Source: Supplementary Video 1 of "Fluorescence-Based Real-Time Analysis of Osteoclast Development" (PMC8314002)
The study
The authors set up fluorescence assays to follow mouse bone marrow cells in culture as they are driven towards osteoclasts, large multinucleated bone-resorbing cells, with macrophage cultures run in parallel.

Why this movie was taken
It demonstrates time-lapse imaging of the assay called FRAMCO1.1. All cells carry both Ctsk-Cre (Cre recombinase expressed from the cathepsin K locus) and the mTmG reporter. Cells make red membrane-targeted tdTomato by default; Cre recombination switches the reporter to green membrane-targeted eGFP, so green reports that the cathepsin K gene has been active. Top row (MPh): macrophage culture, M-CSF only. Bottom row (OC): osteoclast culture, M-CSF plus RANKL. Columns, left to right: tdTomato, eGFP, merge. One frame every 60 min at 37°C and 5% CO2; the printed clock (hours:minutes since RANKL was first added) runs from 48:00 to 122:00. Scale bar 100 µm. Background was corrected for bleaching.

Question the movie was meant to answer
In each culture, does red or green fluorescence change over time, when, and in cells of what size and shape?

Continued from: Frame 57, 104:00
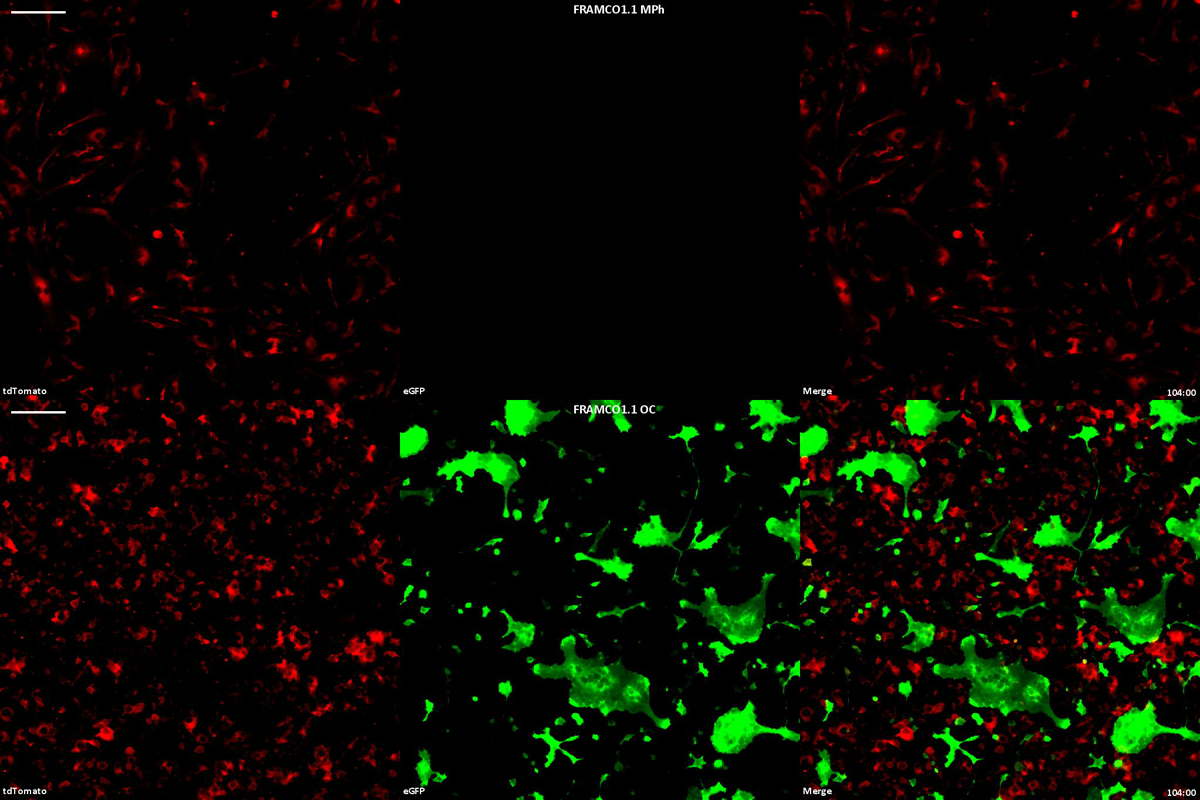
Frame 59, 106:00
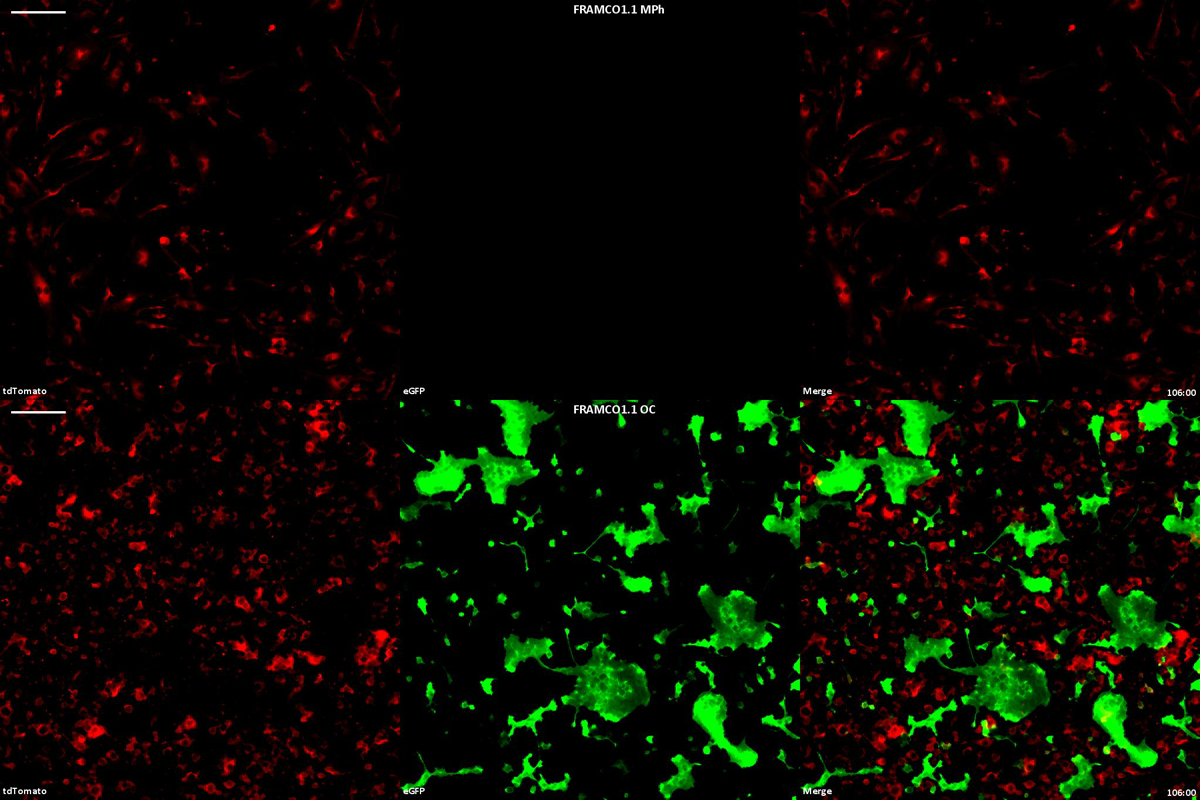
RANKL-treated giants are now remodelling as much as growing. The lower-middle osteoclast retracts its lobes by 105 h and becomes a rounded disc about 130 to 140 µm across by 106 h. Its left lobe meets a smaller eGFP cell that had stood apart there for several hours: the two are joined through a tapering arm at 105 h and only by a thin process at 106 h. The neighbour broadens as the giant's lobe disappears, so it may have fused briefly and then pulled membrane away with it; spreading on its own is also possible. Osteoclast fission is known from other work in living bone [PMC7938889].

In the upper left, a bright cell at the field edge appears to join the arch by 105 h. By 106 h a narrow bridge links a bright oval body to a dimmer lobe, so they may be fusing or separating. The steep brightness difference means I treated even mixing there too confidently at 104 h.

Many rounded dark spots now stud the eGFP mesh of several giants, compatible with multiple nuclei or vacuoles. The lower-right giant stretches into a dumbbell, probably migrating. Many tdTomato-only cells remain, and macrophages still lack eGFP.

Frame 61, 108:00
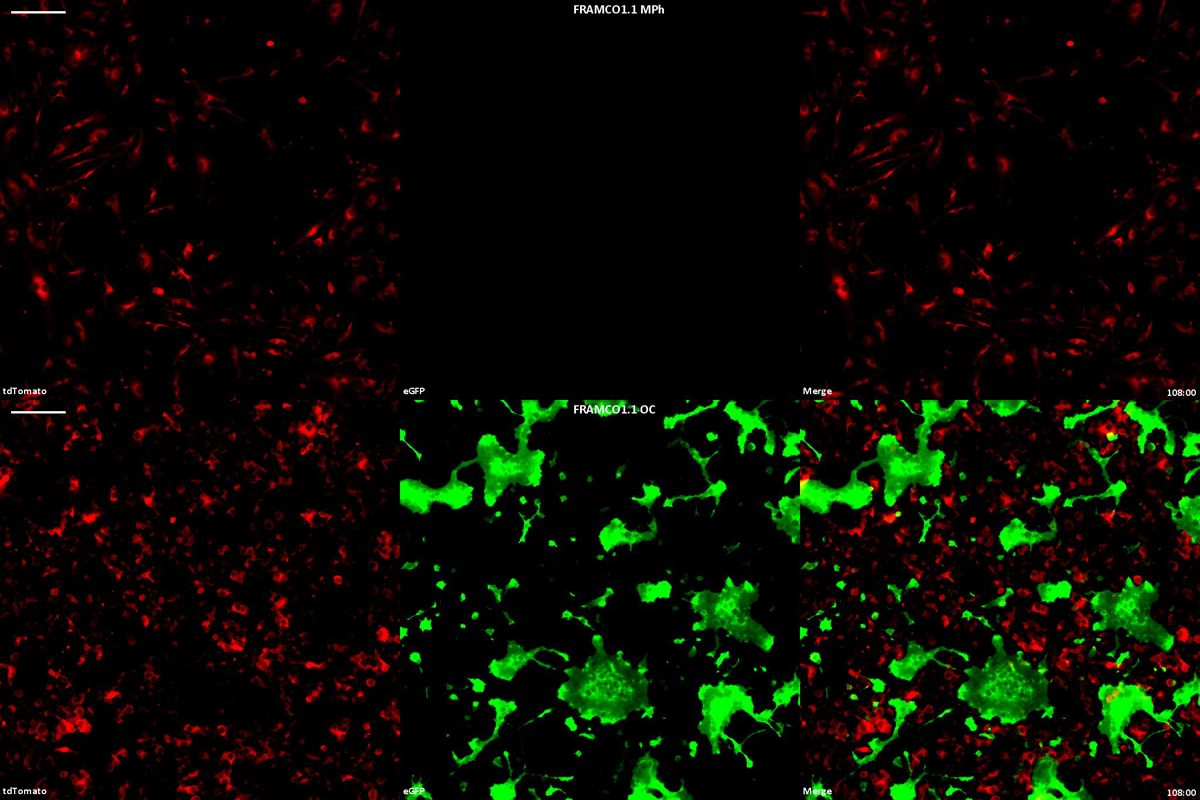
RANKL-treated osteoclasts are now linking into multi-body assemblies rather than simply rounding up into larger discs. In the upper left, the dimmer lobe becomes continuous with the giant at the top edge by 107 h and brightens, as expected if fusion lets membrane eGFP spread into it. By 108 h that junction has narrowed to a neck, and the bridge to the oval body has stretched into a thin strand instead of widening. The three bodies are probably pulling apart by migration while still connected, which could end in either fission or full merger.

The lower-middle osteoclast loses its visible tether by 107 h and spreads to about 160 µm, with short protrusions around its rim. The smaller neighbour leaves larger than it was before contact and extends a curved process back toward the giant, so it may have taken membrane with it, and renewed contact is possible. Dozens of dark spots, most roughly 8 µm across, cluster in the giant's central mesh, leaving a smoother margin. Their size suits nuclei, which membrane eGFP would outline, though vacuoles are not excluded.

The lower-right dumbbell gathers into a lobed body with thin tails, showing shape change without clear growth. Macrophages still lack eGFP.

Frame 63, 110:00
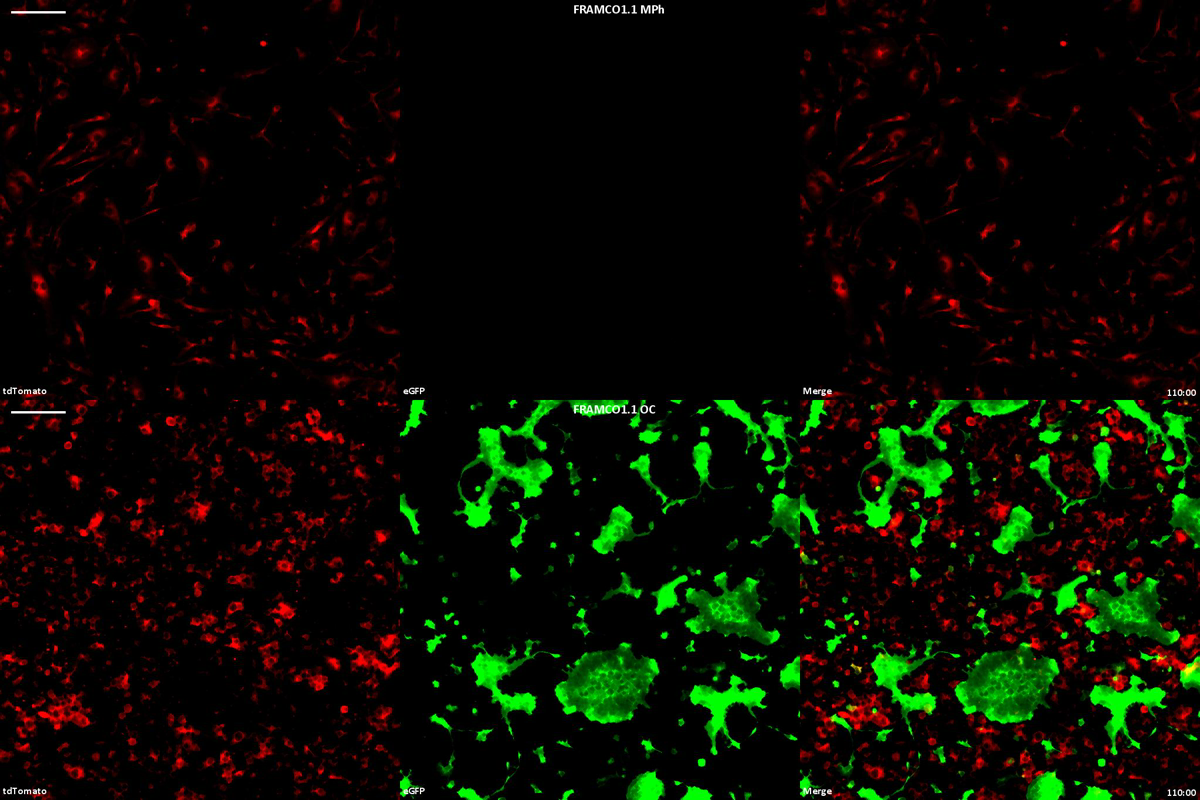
RANKL-treated osteoclasts are now remaking their connections: one long-tethered cell finds a new partner, and a stretched assembly draws back together. The smaller neighbour that had lost its tether to the lower-middle giant does not rejoin it. By 109 h it is continuous with a branched eGFP cell below it, and the pair stays joined at 110 h across a narrow waist, so fusion is likely but not proven.

The lower-middle giant meanwhile flattens from about 160 to 190 µm with a smoother rim. It shows no obvious new partner, so this is probably spreading.

In the upper left, the oval body divides by 109 h. One part stays at the field edge; the other remains on the strand and by 110 h meets a lobe of the giant, closing a loop. This looks like fission at one end and renewed contact at the other, unless the oval was two overlapping cells.

A bright compact cell also moves up against the giant on the right, but their sharp brightness difference argues against mixing yet. Macrophages still lack eGFP.

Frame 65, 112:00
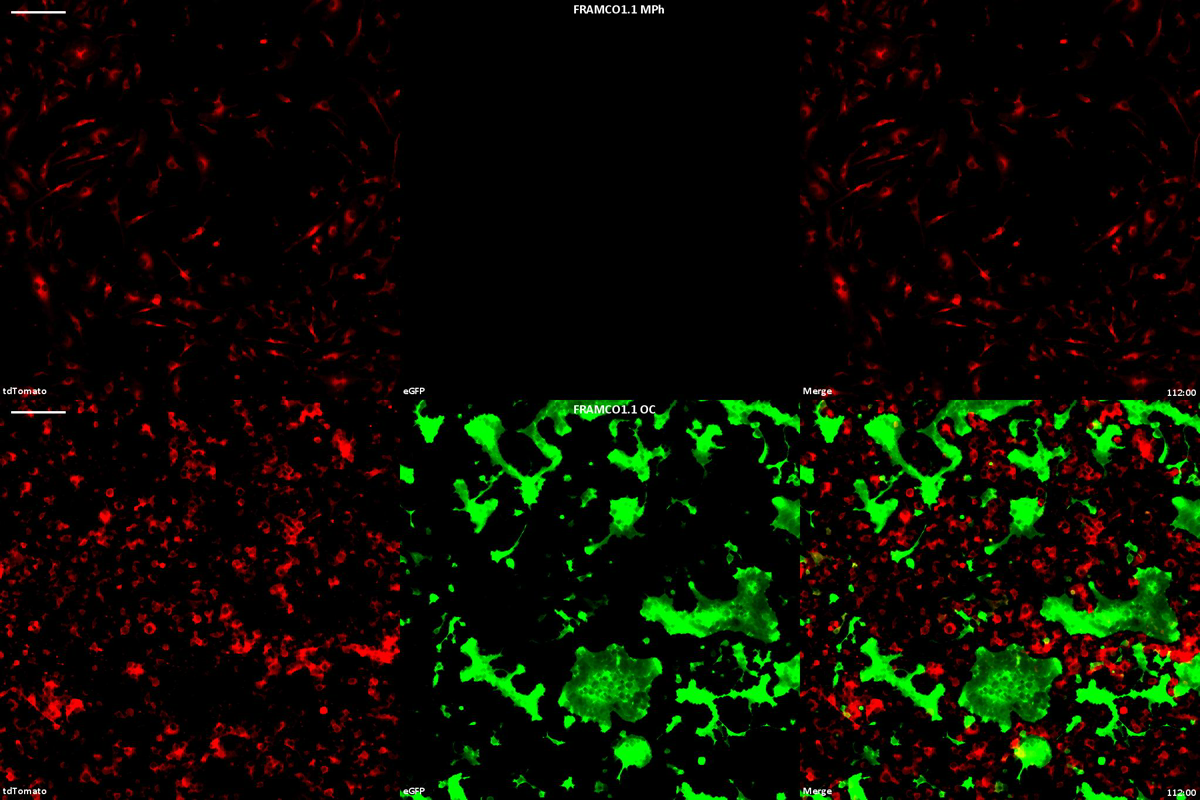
RANKL-treated osteoclasts are still growing by fusion, and the giant on the right now appears to take in the bright eGFP cell beside it. The partner rounds up against it at 111 h, still much brighter; by 112 h they form one continuous body about 250 µm long. A graded fall in eGFP replaces the sharp step, as expected if membrane protein has begun spreading from partner to giant. A dimmer cell touching the partner at 111 h is no longer separate and may have joined too. Without nuclei, close overlap cannot be excluded.

The pair left of the lower-middle giant remains joined and its waist thickens, strengthening the fusion reading. In the upper left, the oval-derived cell draws away by 112 h, leaving at most a thin process, so its contact with the assembly was probably temporary.

At the lower edge, a bright eGFP cell overlaps strong tdTomato: fusion with an unswitched cell, engulfment or simple overlap are all possible. Macrophages still lack eGFP.

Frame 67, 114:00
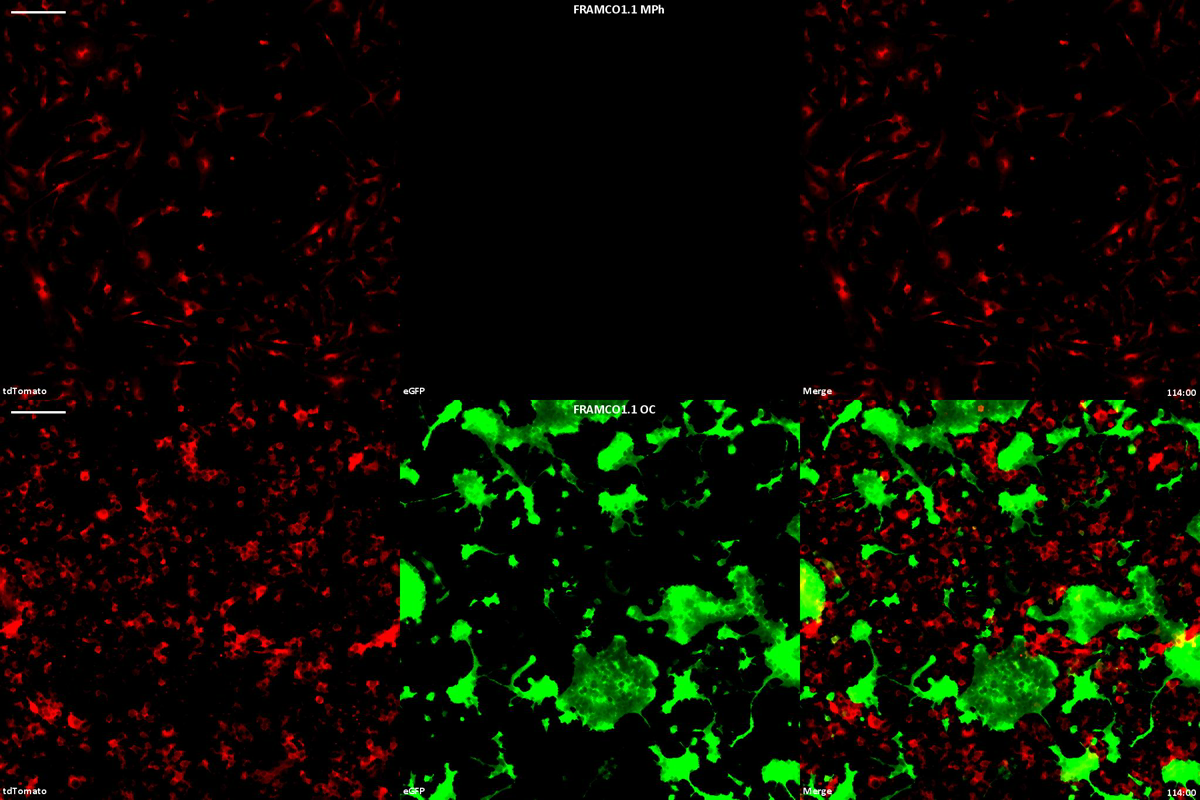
RANKL-treated osteoclasts are now consolidating some mergers while other connections thin to threads. The giant on the right keeps its partner as one continuous body through 114 h, supporting fusion, although a brightness gradient persists. By then its lower arm meets a much brighter body at the field edge, with no clear evidence of mixing.

In the upper left, the left lobe joins the top-edge giant directly and broadly by 114 h. The cell at the old loop's lower junction now hangs from a thin strand, probably being left behind by retraction.

The pair beside the lower-middle giant stretches into two bodies joined by a fine process at most, so I read fusion too strongly at 112 h. The right-hand body now touches the giant.

At the lower edge, the mixed cell appears to move and reshape with its tdTomato, favouring fusion or engulfment over chance overlap. Macrophages still lack eGFP.

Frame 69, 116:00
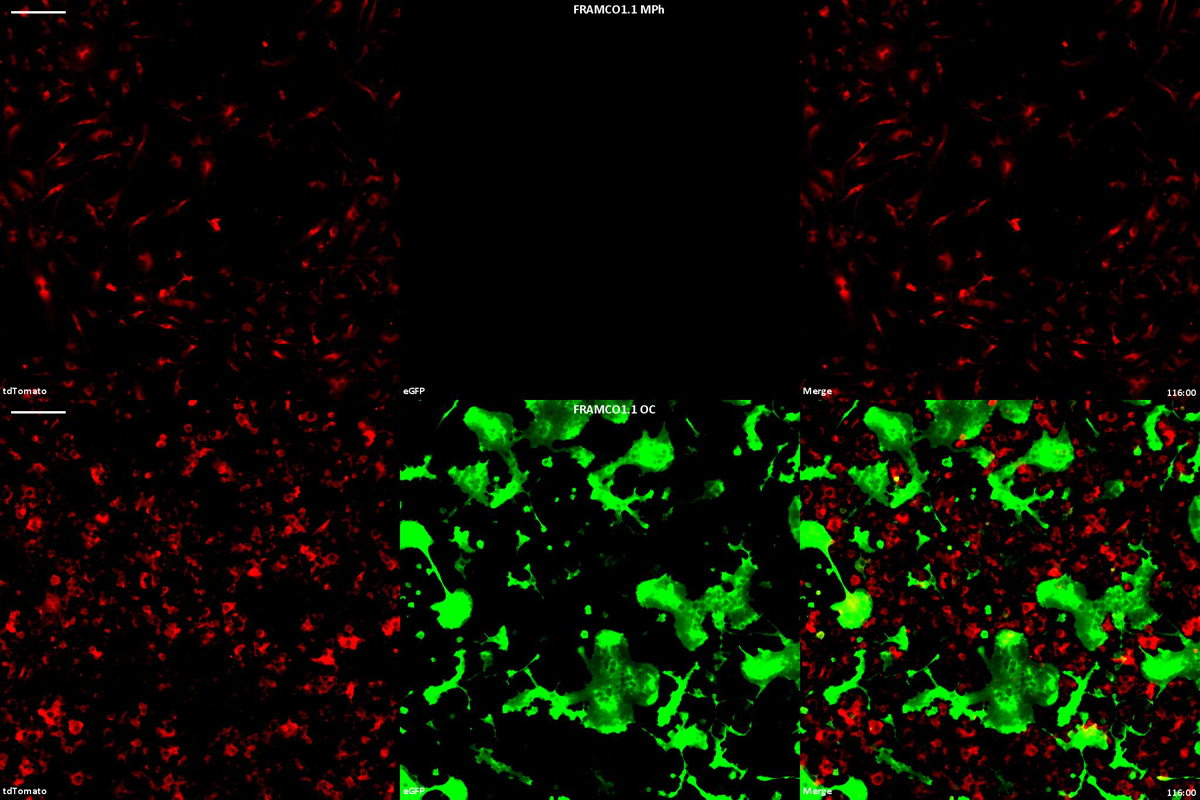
RANKL-treated osteoclasts are now fusing and pulling apart at the same time. In the upper centre, two bright eGFP cells that were separate at 114 h touch at 115 h, after the oval one elongates toward its neighbour, and by 116 h form one continuous C-shaped body about 160 µm across. Their similar brightness means mixing cannot be judged, but fusion is likely. The lower-middle giant becomes broadly continuous with the body touching its left side by 115 h; at 116 h it draws into a cross shape and that junction narrows, so the merger is still unproven.

At the left edge, a large osteoclast curves, then appears as two bodies joined by a thin strand, probably early fission or a stretched cell. The outer body overlaps tdTomato.

In the upper left, the hanging cell's strand thickens and it meets the oval-derived cell, so it was not simply being left behind as I suggested; the broad top-edge junction thins. The right giant separates from the brighter edge body, so that contact did not lead to fusion. Macrophages still lack eGFP.

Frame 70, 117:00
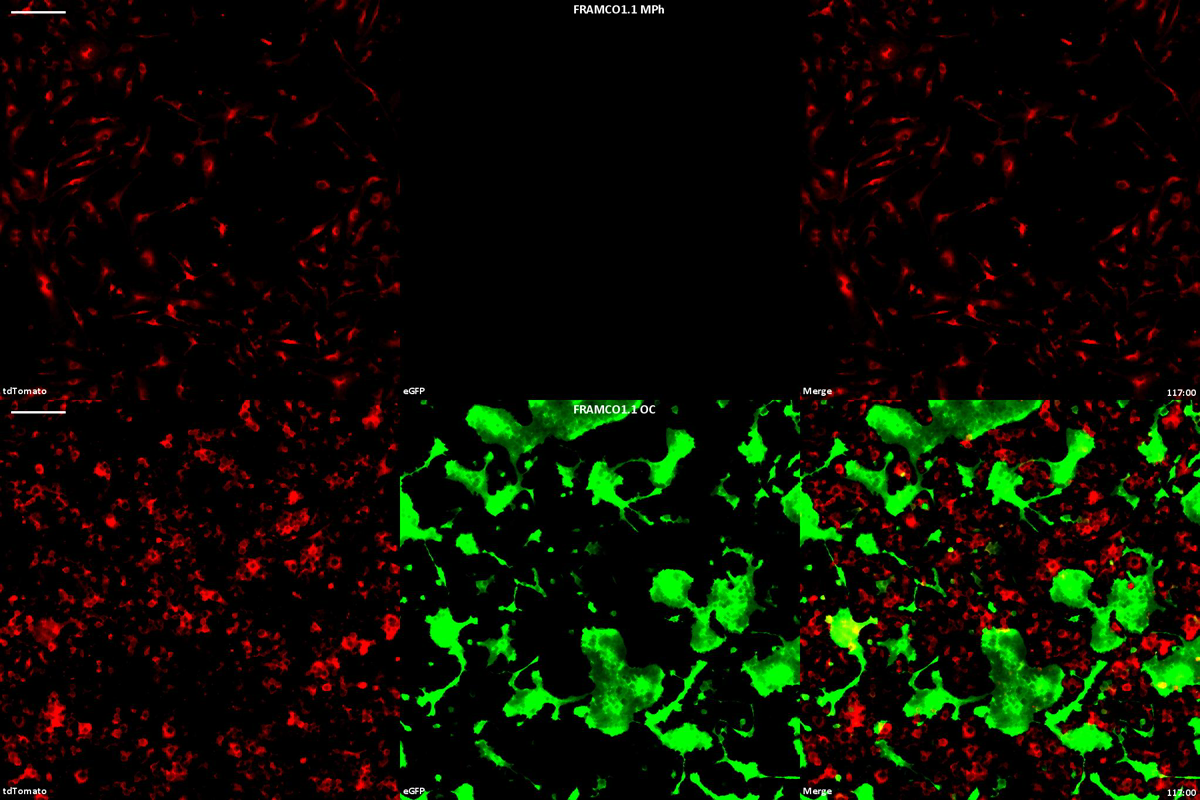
RANKL-treated osteoclasts are now drawing several large bodies into lobes joined by narrow necks, while one giant consolidates. The outer body at the left edge loses its strand to its neighbour and becomes continuous, through a curved process, with an elongated eGFP cell below it. This could be fission followed by a new fusion, or only brief contacts. It still carries tdTomato, perhaps from an unswitched partner or an overlying cell.

At the top edge, the thinned junction widens again and the lobes form one body about 330 µm long within the field, so fusion there is likely. The strand to the hanging pair thins.

The C-shaped cell stretches into two lobes with a fine bridge, so I probably called fusion too readily at 116 h. The right giant also narrows into three lobes, and the lower-middle giant keeps only a tapered link to its left neighbour.

At the lower edge, the mixed cell loses its tdTomato overlap within an hour, favouring overlap over the fusion or engulfment I suggested. Macrophages still lack eGFP.

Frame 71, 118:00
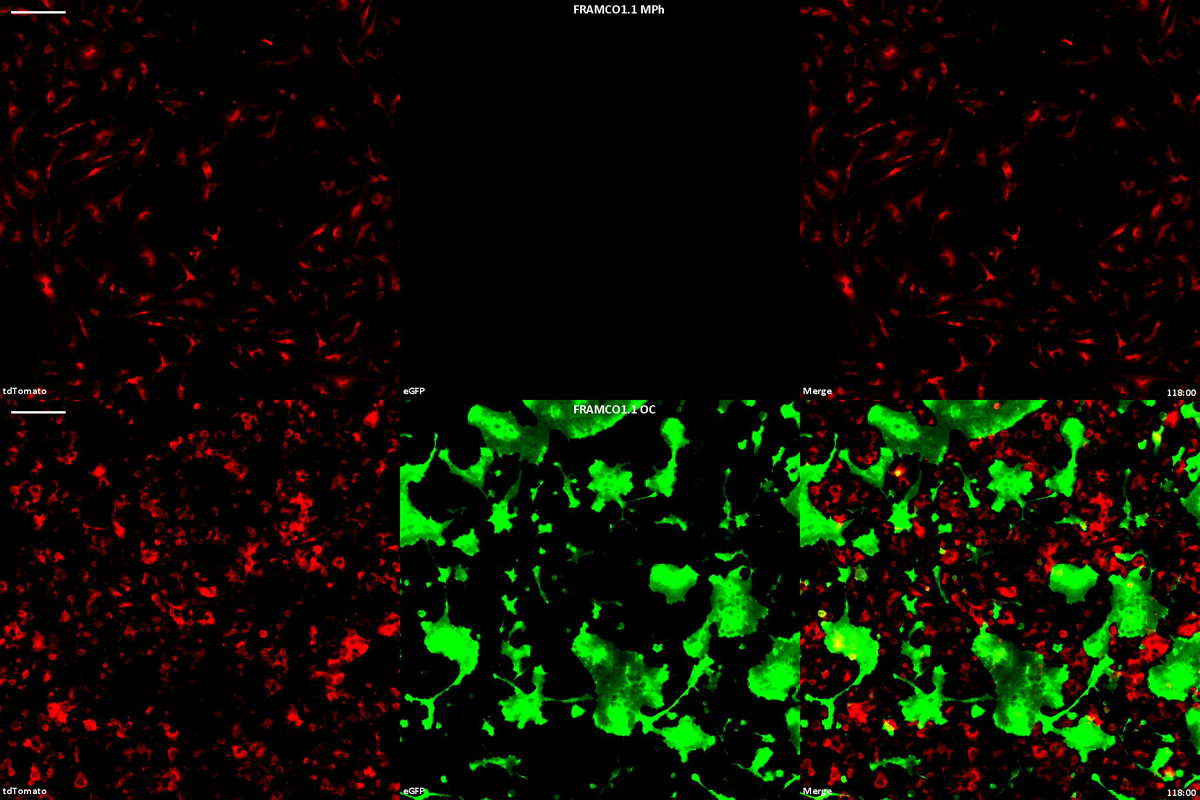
RANKL-treated osteoclasts are now mostly coming apart at their necks. The left lobe of the three-lobed giant on the right separates and rounds into a compact disc within the hour, while the other two lobes stay joined across a waist. The detached lobe stays intact and spread, as expected from fission, but it may never have fused. Its release weakens the stable merger I inferred at 112 to 114 h.

The stretched C-shaped cell also resolves into a star-shaped osteoclast and a dumbbell-shaped one, with only fine processes between them. The hanging pair splits, and one part contracts into a small star under a tapered strand. These synchronous losses suggest that migration and contraction break thin connections.

The tdTomato-overlapping body at the left edge instead broadens and keeps its curved tail, favouring a real connection with the cell below. Rounded dark spots pack the lower-middle giant's mesh, still either nuclei or vacuoles. Macrophages still lack eGFP.

